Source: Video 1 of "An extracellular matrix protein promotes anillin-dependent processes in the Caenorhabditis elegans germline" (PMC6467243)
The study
The authors use the germline of the nematode Caenorhabditis elegans to ask what the extracellular matrix protein Hemicentin (HIM-4) does for germ cells. Germ cells sit around a shared central space, the rachis, in a syncytial gonad. The authors deplete HIM-4 by feeding RNAi or use a mutant, and film living, anaesthetised young adult hermaphrodites by confocal microscopy.

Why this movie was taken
It follows germ cells over time in a him-4(RNAi) gonad; no control is shown in this file. GFP::PH (green) marks cell membranes and mCherry::HIS (red) marks histone, so chromosomes and nuclei. It is a single panel covering the mitotic and meiotic transition zones. Labels i to iv in the first frame mark cells to follow; the paper places ii in the mitotic zone and iii and iv in the transition zone. The printed clock, read as h:min:s, runs from 00:00:00 to 01:38:40 over 297 frames, about 20 s per frame. No scale bar is visible in the frames shown.

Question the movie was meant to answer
When HIM-4 is depleted, how do the membranes and nuclei of germ cells in these two zones behave over time?

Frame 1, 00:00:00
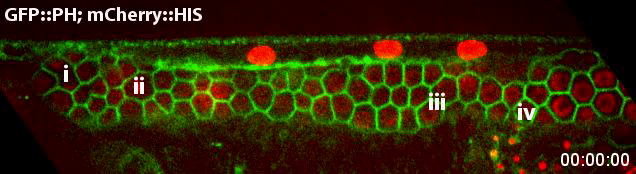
This is the distal arm of a *C. elegans* gonad, where germ cells divide in the mitotic zone and then enter meiosis in the transition zone. Each germ cell normally keeps an opening to the shared rachis, while its side membranes hold its nucleus apart from its neighbours'. Actomyosin tension and cytoskeletal proteins at these openings keep the partitions stable, and somatic sheath cells and matrix surround the tissue. Hemicentin is a secreted matrix protein. Earlier work linked its loss to multinucleate germ cells, read either as fusion of neighbours or as failed cytokinesis [PMC3707829]. Following single cells should show whether partitions form, hold or collapse after depletion.

At the start, the epithelium-like order is largely intact. GFP::PH outlines a honeycomb of closed cells, mostly with one nucleus each and diffuse histone signal, as expected of interphase or early meiotic chromatin. The compartment at i differs: two histone masses lie at its opposite ends with no complete wall between them, so this is probably a late division or a cell already holding two nuclei. Cells beyond iv are larger, with dark nuclear centres, probably nucleoli. The large, intense nuclei outside the germ-cell layer are probably somatic. This plane cuts the cell layer without clearly showing the rachis, and the labels partly hide the cells at ii, iii and iv.

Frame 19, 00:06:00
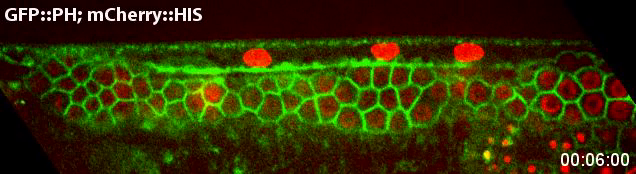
Germ cells divide in the mitotic zone while one meiotic-side partition breaks, so HIM-4 depletion leaves mitosis running but lets a wall fail locally. At i, the two nuclei share one compartment until a membrane grows across from the distal side and closes by about 04:00, a completed cytokinesis. At ii, chromatin splits into two masses at 00:20 and reaches opposite ends by 01:00: anaphase. The nuclei then round up, a furrow enters from about 04:00, and a thin septum spans the cell by about 05:40. A third cell at the distal tip gathers its histone signal into a plate by 05:00.

At iii the opposite happens. Two closed cells, each with an interphase-like nucleus, share a sharp wall until 01:00. At 01:40 that wall has a gap at one end and a free-ended spur at the other; the spur shortens and by 03:00 both nuclei lie in one elongated compartment. The wall between the upper nucleus and its proximal neighbour stays sharp, so focus alone does not explain the loss. The recoil fits membrane retraction under tension, because neither nucleus was dividing. In normal gonads, drug-induced loss of actin collapses such membranes within 1 to 2 minutes [PMC6224597].

Walls between iii and iv also fade, probably with depth.

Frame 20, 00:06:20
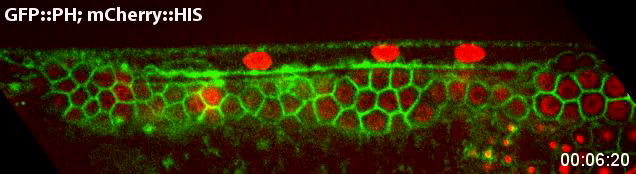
Cytokinesis at ii is finishing. The septum between its two daughter nuclei, thin at 06:00, is a sharp continuous wall at 06:20, so this HIM-4-depleted cell has partitioned its daughters about six minutes after anaphase. The chromatin plate of the dividing distal-tip cell becomes rounder and lies nearer the proximal wall, which could be the start of segregation or a new section through the plate.

The merged compartment at iii keeps two nuclei and grows no wall back. Elsewhere the whole gonad and the somatic nuclei beside it move slightly, and membranes sharpen in some cells while fading in others. Such a coordinated change fits the anaesthetised worm shifting through the focal plane better than many partitions remodelling at once, so the faint walls between iii and iv are no stronger as evidence of loosening. The brightest germ cell keeps diffuse histone signal, with no sign of mitosis.

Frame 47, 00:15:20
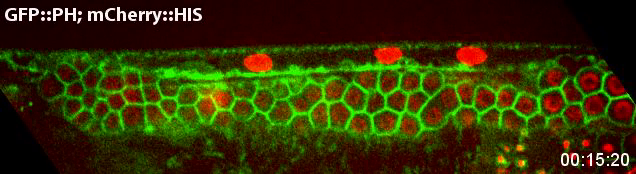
Most partitions between iii and iv are clearly present, so their earlier fading was largely focal, but the lost wall at iii does not return. Over nine minutes GFP::PH gradually closes around nucleus after nucleus in this row and a second row emerges, while at iii two diffuse nuclei stay inside one elongated rim. Neighbouring walls become sharp around that gap, which strengthens the case that its partition really retracted in the first minutes.

A second pair loses its wall in the layer beneath the stretch between the distal and middle somatic nuclei. There the membrane between a small cell and its neighbour toward the somatic nuclei is already faint at 06:20, gone by about 08:00 and still missing at 15:20, when both nuclei lie in one compartment. This region blurred during the change, so the timing is less secure than at iii.

The mitotic zone keeps dividing normally. The distal-tip cell that had formed a chromatin plate carries a compact chromatin mass against its proximal wall from about 07:40, as in anaphase; that mass becomes a rounded nucleus, and a new wall separates it from a distal nucleus by about 15:00. The two daughters of ii remain partitioned.

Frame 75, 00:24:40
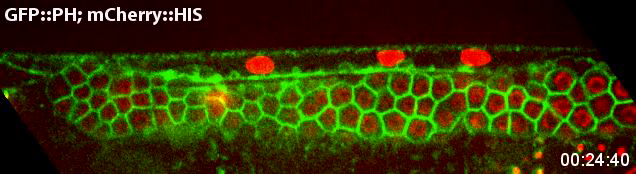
Most germ cells keep their partitions over these nine minutes, and the two merged compartments keep their gaps. At iii, two separate nuclei stay inside one sharp rim, with no wall or spur between them while every surrounding wall is clear; the second pair, farther distal, also stays open. Missing walls that outlast changes of depth are probably real. The daughters of ii remain on opposite sides of their septum.

At the very distal tip, a large rounded germ cell begins to look mitotic. Its nucleus loses its even outline, and histone signal gathers into a hazy central patch surrounded by a dark zone between about 21:40 and 23:40, as expected when the nuclear envelope breaks down and chromosomes condense.

Beyond iv, one large cell loses its dark nucleolar centre as a proximal neighbour gains one, so the section is sliding through the layer. A thin oblique GFP::PH line separates the first nucleus from one entering beneath it; a slanted partition crossing the plane explains this without fusion. The brightest germ cell slides out of view beside an equally labelled neighbour, leaving separate histone patches on either side of a wall rather than one condensing nucleus.

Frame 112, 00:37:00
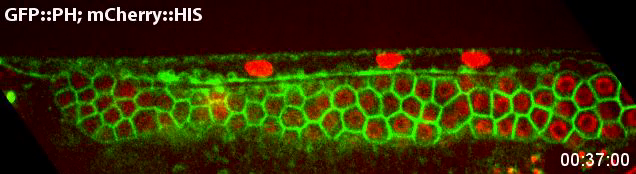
The two daughters of ii lose the wall that their cytokinesis built. Their septum is sharp from 06:20 until about 29:20, then opens at the edge nearer the somatic nuclei. A spur hangs from the opposite wall at 30:20 to 32:00, shortens, and is gone by 32:20, leaving two diffuse, interphase-like nuclei in one compartment. The wall beside the distal daughter keeps its strength throughout, so a focal shift is unlikely. This is late retraction of a completed partition, about 24 minutes after it closed, rather than failed furrowing. It repeats in the mitotic zone what was seen at iii.

Another cell divides successfully at the distal tip. Its chromatin condenses against one wall from about 25:20, consistent with one anaphase set in section, then spreads into a rounded nucleus. A second nucleus and a new membrane between them appear at about 31:00 to 33:40. HIM-4-depleted cells can therefore still form partitions.

At iii, two nuclei are clearly resolved inside one rim, so that cell is binucleate. The other merged pair also stays open. The large cells beyond iv remain separate compartments.

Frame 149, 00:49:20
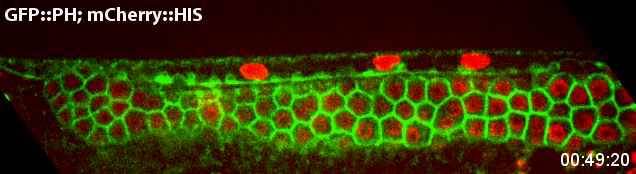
The germ cell at iv now opens into its neighbour, so partition loss is seen live again in the transition zone. Its small, wedge-shaped compartment is closed until about 37:20. The tip farthest from the somatic nuclei then parts by 38:00 and its side walls spread into two parallel sheets. From about 41:00 a second histone profile occupies the gap, and by 49:20 two nuclei lie in line within one tall compartment. The cell's other walls keep their full GFP::PH signal, which argues against a simple loss of focus. A slanted wall leaving the plane, or the section meeting a rachis opening, remains possible because the second nucleus was not visible beforehand.

No chromosomes condense in either nucleus, so this fits membrane retraction between non-dividing cells rather than failed cytokinesis.

The earlier merged compartments stay open. The daughters of ii share one wide outline, the two nuclei at iii remain distinct, and the pair beneath the stretch between the distal and middle somatic nuclei touch inside one rim. Three persistent gaps among stable walls suggest that lost partitions are not readily rebuilt. The large cells beyond iv remain separate, and their histone rings fill in as the section moves off the nucleoli.

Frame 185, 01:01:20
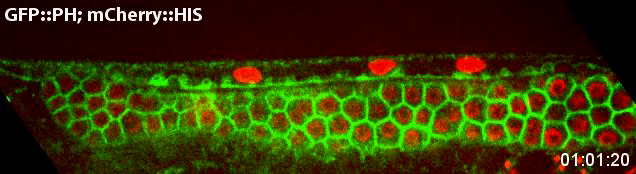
The merged germ cells hold their state for another 12 minutes, so a lost partition looks like a stable condition rather than a passing stage. At iii the two nuclei stay resolved inside one rim. At iv two nuclei remain stacked in one tall compartment. The daughters of ii lie side by side with no wall between them, about half an hour after theirs retracted. No furrow or membrane spur grows in any of these cells, and their histone signal stays diffuse.

In the pair between the distal and middle somatic nuclei, the two histone profiles blend by 01:01:20 into a notched, bean-shaped mass. The nuclei could be overlapping more or beginning to fuse, but the gonad and somatic nuclei shift together at the end, so a new section through touching nuclei is more likely. With no wall to keep them apart, two genomes probably share one cytoplasm; if cells such as the ii pair later entered mitosis together, chromosome number could become abnormal, though that is not seen here.

Other germ cells remain mostly partitioned, with no clear division or new collapse.

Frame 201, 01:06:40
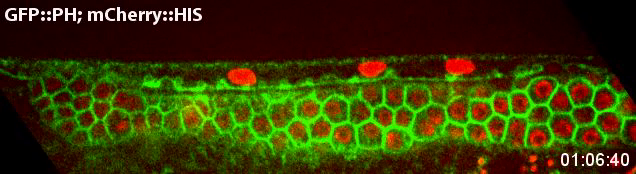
A germ cell in the mitotic zone enters mitosis, next to the merged daughters of ii on the side away from the somatic nuclei. Its chromatin clumps from about 01:02:20 while the rest of the nuclear area darkens, and by 01:05:00 to 01:06:40 it forms a compact bar in the middle of a rounded cell. That is a prometaphase or metaphase figure, with chromosomes gathered for segregation, so HIM-4 depletion has not stopped germ cells from cycling more than an hour into imaging.

The merged compartments do not change. At iii, beneath the gap between the middle and most proximal somatic nuclei, two histone lobes stay distinct inside one rim for most of the interval and then partly overlap at 01:06:40. GFP::PH blurs across the region around 01:04:00, then sharpens around this cell without revealing a wall. The compartment spans roughly the area of two mononucleate neighbours, as expected of two cells that lost their partition. The ii and iv compartments also stay open.

Neighbouring cells keep their walls, so the defect remains local.

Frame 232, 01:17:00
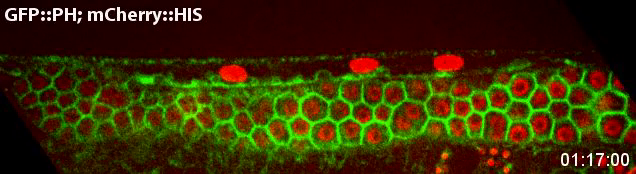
The mitotic cell beside the merged ii daughters segregates its chromosomes and divides. Its chromatin bar splits at about 01:08:40; one bright mass moves to the wall facing ii and a dimmer one moves the opposite way. The cell lengthens and narrows as its sides draw in, and by about 01:16:40 to 01:17:00 a membrane separates the bright daughter nucleus from a second nucleus beyond it. The dimmer set lies partly out of section, but a wall forms on schedule, so cytokinesis still works after HIM-4 depletion.

The cell at iii is still binucleate, now in its clearest view yet. At 01:17:00 two rounded nuclei touch, each similar in size to a neighbour's nucleus, while GFP::PH forms one sharp rim around the pair. Two whole nuclei argue against nuclear fusion or fragmentation. Bright histone patches sit off-centre in these nuclei and in a neighbour for several minutes. Chromatin clusters to one side in normal transition-zone nuclei, but the patches even out as the gonad shifts at the end, so they may reflect section depth.

The ii and iv compartments remain open. Surrounding cells keep their partitions, and many walls sharpen together after that shift, so nothing suggests repair.

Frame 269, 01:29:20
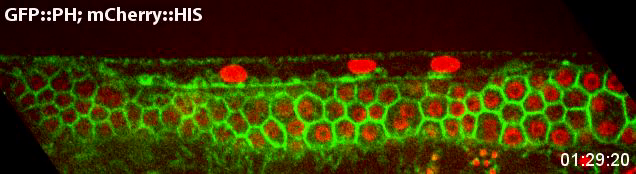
Two germ cells beyond iv, at the proximal edge of the view, lose the partition between them, another membrane retraction caught live. At 01:17:00 a sharp GFP::PH wall separates their nuclei. By about 01:18:20 it has parted at its distal end, leaving a spur on the proximal side that is small by 01:19:00, and by 01:20:40 both nuclei lie in one large compartment. The gap persists to 01:29:20 while surrounding walls stay sharp, so a focal shift alone is less likely, although a slanted wall leaving the section is not excluded.

The distal wall, once angled where the partition met it, becomes smoother, as expected if the partition stopped pulling there. The nuclei stay apart, without condensed chromosomes, so this fits membrane retraction rather than failed cytokinesis. The sequence of gap, free-ended spur and recoil matches iii and the daughters of ii, so one mechanism probably acts across the mitotic and meiotic regions. Weakened anchorage of partitions after HIM-4 depletion could be the cause, but no control is shown.

The iii, ii and iv compartments remain unpartitioned. The daughters of the latest division stay on opposite sides of their new wall.

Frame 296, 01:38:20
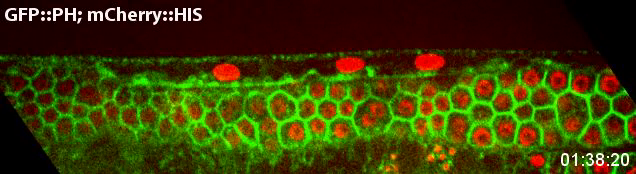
The two proximal germ cells that lost their partition do not rebuild it over these nine minutes. GFP::PH still forms one large outline at the edge of the view, with no new wall or spur crossing it, although most walls around it remain clear. A missing partition lasting from about 01:21:00 to 01:38:20 favours real retraction over a brief focal loss. The distal nucleus fades by about 01:32:20 while the other stays labelled; it has probably left the section, and neither fusion nor expulsion into the rachis can be read from this.

The other merged compartments hold too. At iii two histone profiles stay inside one rim, and at iv a long histone profile fills one tall compartment. The daughters of ii now give one broad profile that no longer resolves cleanly into two, which could be overlap or fusion. None shows mitosis or a furrow.

The germ-cell layer slips distally relative to the outer somatic nuclei, most in the last two minutes. Body movement could cause this slip; looser attachment after HIM-4 depletion is only a guess without a control.

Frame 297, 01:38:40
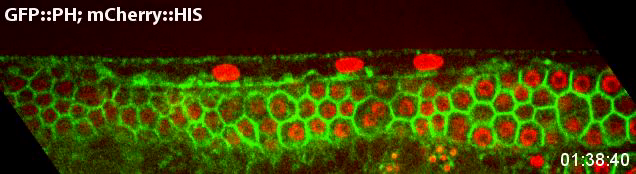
The germ cells neither divide, fuse nor lose a partition in these last 20 seconds. The germ-cell layer only shifts slightly, and small changes in wall sharpness and histone texture fit that movement. The cell at iii still holds two touching histone profiles inside one GFP::PH rim, and the large proximal compartment has grown no new wall. Slightly proximal to the most proximal somatic nucleus, on the far side of the layer, the compartment at iv keeps a long histone profile, best explained by its two nuclei now overlapping.

Over the whole movie, most germ cells kept one nucleus behind intact walls, so HIM-4 depletion produced local rather than tissue-wide failure here. Partitions were lost live at iii, between the daughters of ii, at iv and beyond iv, plus one less clearly timed pair farther distal, and none was rebuilt. Several mitotic cells, including i and ii, completed a visible partition, and ii lost its wall only later, between interphase-like nuclei. Membrane retraction is therefore the main route to multinucleate cells seen here; a failed furrow was not. Without a control, the defect cannot be tied to HIM-4 from this movie alone.

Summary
In the distal *C. elegans* gonad, membrane partitions separate germ nuclei that share a syncytium through openings to the rachis. Under HIM-4 depletion most germ cells kept one nucleus behind continuous GFP::PH walls from 00:00:00 to 01:38:40, but single partitions broke and stayed broken.

At iii, a wall between two non-dividing cells opened at 01:40 and was gone by 03:00. A second pair farther distal lost its wall at about 05:20 to 08:00, in a blurred region. At ii, anaphase at 00:20 to 01:00 was followed by a septum complete by about 06:20; that wall retracted at 30:20 to 32:20. The cell at iv opened into a neighbour at about 37:20 to 41:00. Beyond iv, two large cells lost their wall at 01:17:20 to 01:20:40. Several losses showed a gap, a shortening free-ended spur, then one shared compartment. None was rebuilt.

Division continued. The cell at i closed its septum by about 04:00, two distal-tip cells divided, and a cell next to ii went through a chromosome bar at 01:05:00, anaphase at 01:08:40 and a new wall by 01:17:00.

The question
The movie answers this well for the route, less for the cause. After HIM-4 depletion, germ-cell membranes in both zones usually hold, but individual partitions retract within minutes and leave two nuclei in one lasting compartment. The clearest evidence is 01:00 to 03:00 at iii and 29:20 to 32:20 at ii, where neighbouring walls kept their signal. At ii, cytokinesis first succeeded and the wall failed about 24 minutes later, so multinucleate cells arose here by membrane retraction. I saw no failed furrow, but few divisions lay fully in this plane. The single section leaves a slanted wall possible at iv and beyond iv, and without a matched control HIM-4 cannot be assigned as the cause.

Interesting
1. The daughters of ii were separated for about 24 minutes before their wall opened. Closing a furrow and keeping the partition may therefore need different support. In a control movie of the same study, myosin-labelled furrows close about six minutes after chromosomes begin to separate, much as at ii. Confidence is high for the sequence, low on mechanism. Filming HIM-4, anillin and myosin at such partitions up to the moment of opening would test whether anchorage is lost first.

2. The nuclei at iii touch yet apparently remain distinct for over an hour, whereas the ii pair ends as one broad profile. Losing a partition may be insufficient for nuclear fusion. Confidence is moderate that the iii nuclei are distinct, low for ii. Three-dimensional imaging with nuclear-envelope markers, continued into the next division or later meiosis, would test this and reveal chromosome-number errors.

3. The germ-cell layer slips distally relative to the outer somatic nuclei, visibly between 00:49:20 and 01:38:40. Slip is fairly likely; looser attachment is a guess, since body movement or normal gonad sliding could cause it. Tracking identified sheath, body-wall and germ nuclei in control and depleted worms, with labelled basement membrane, would locate any weak attachment.

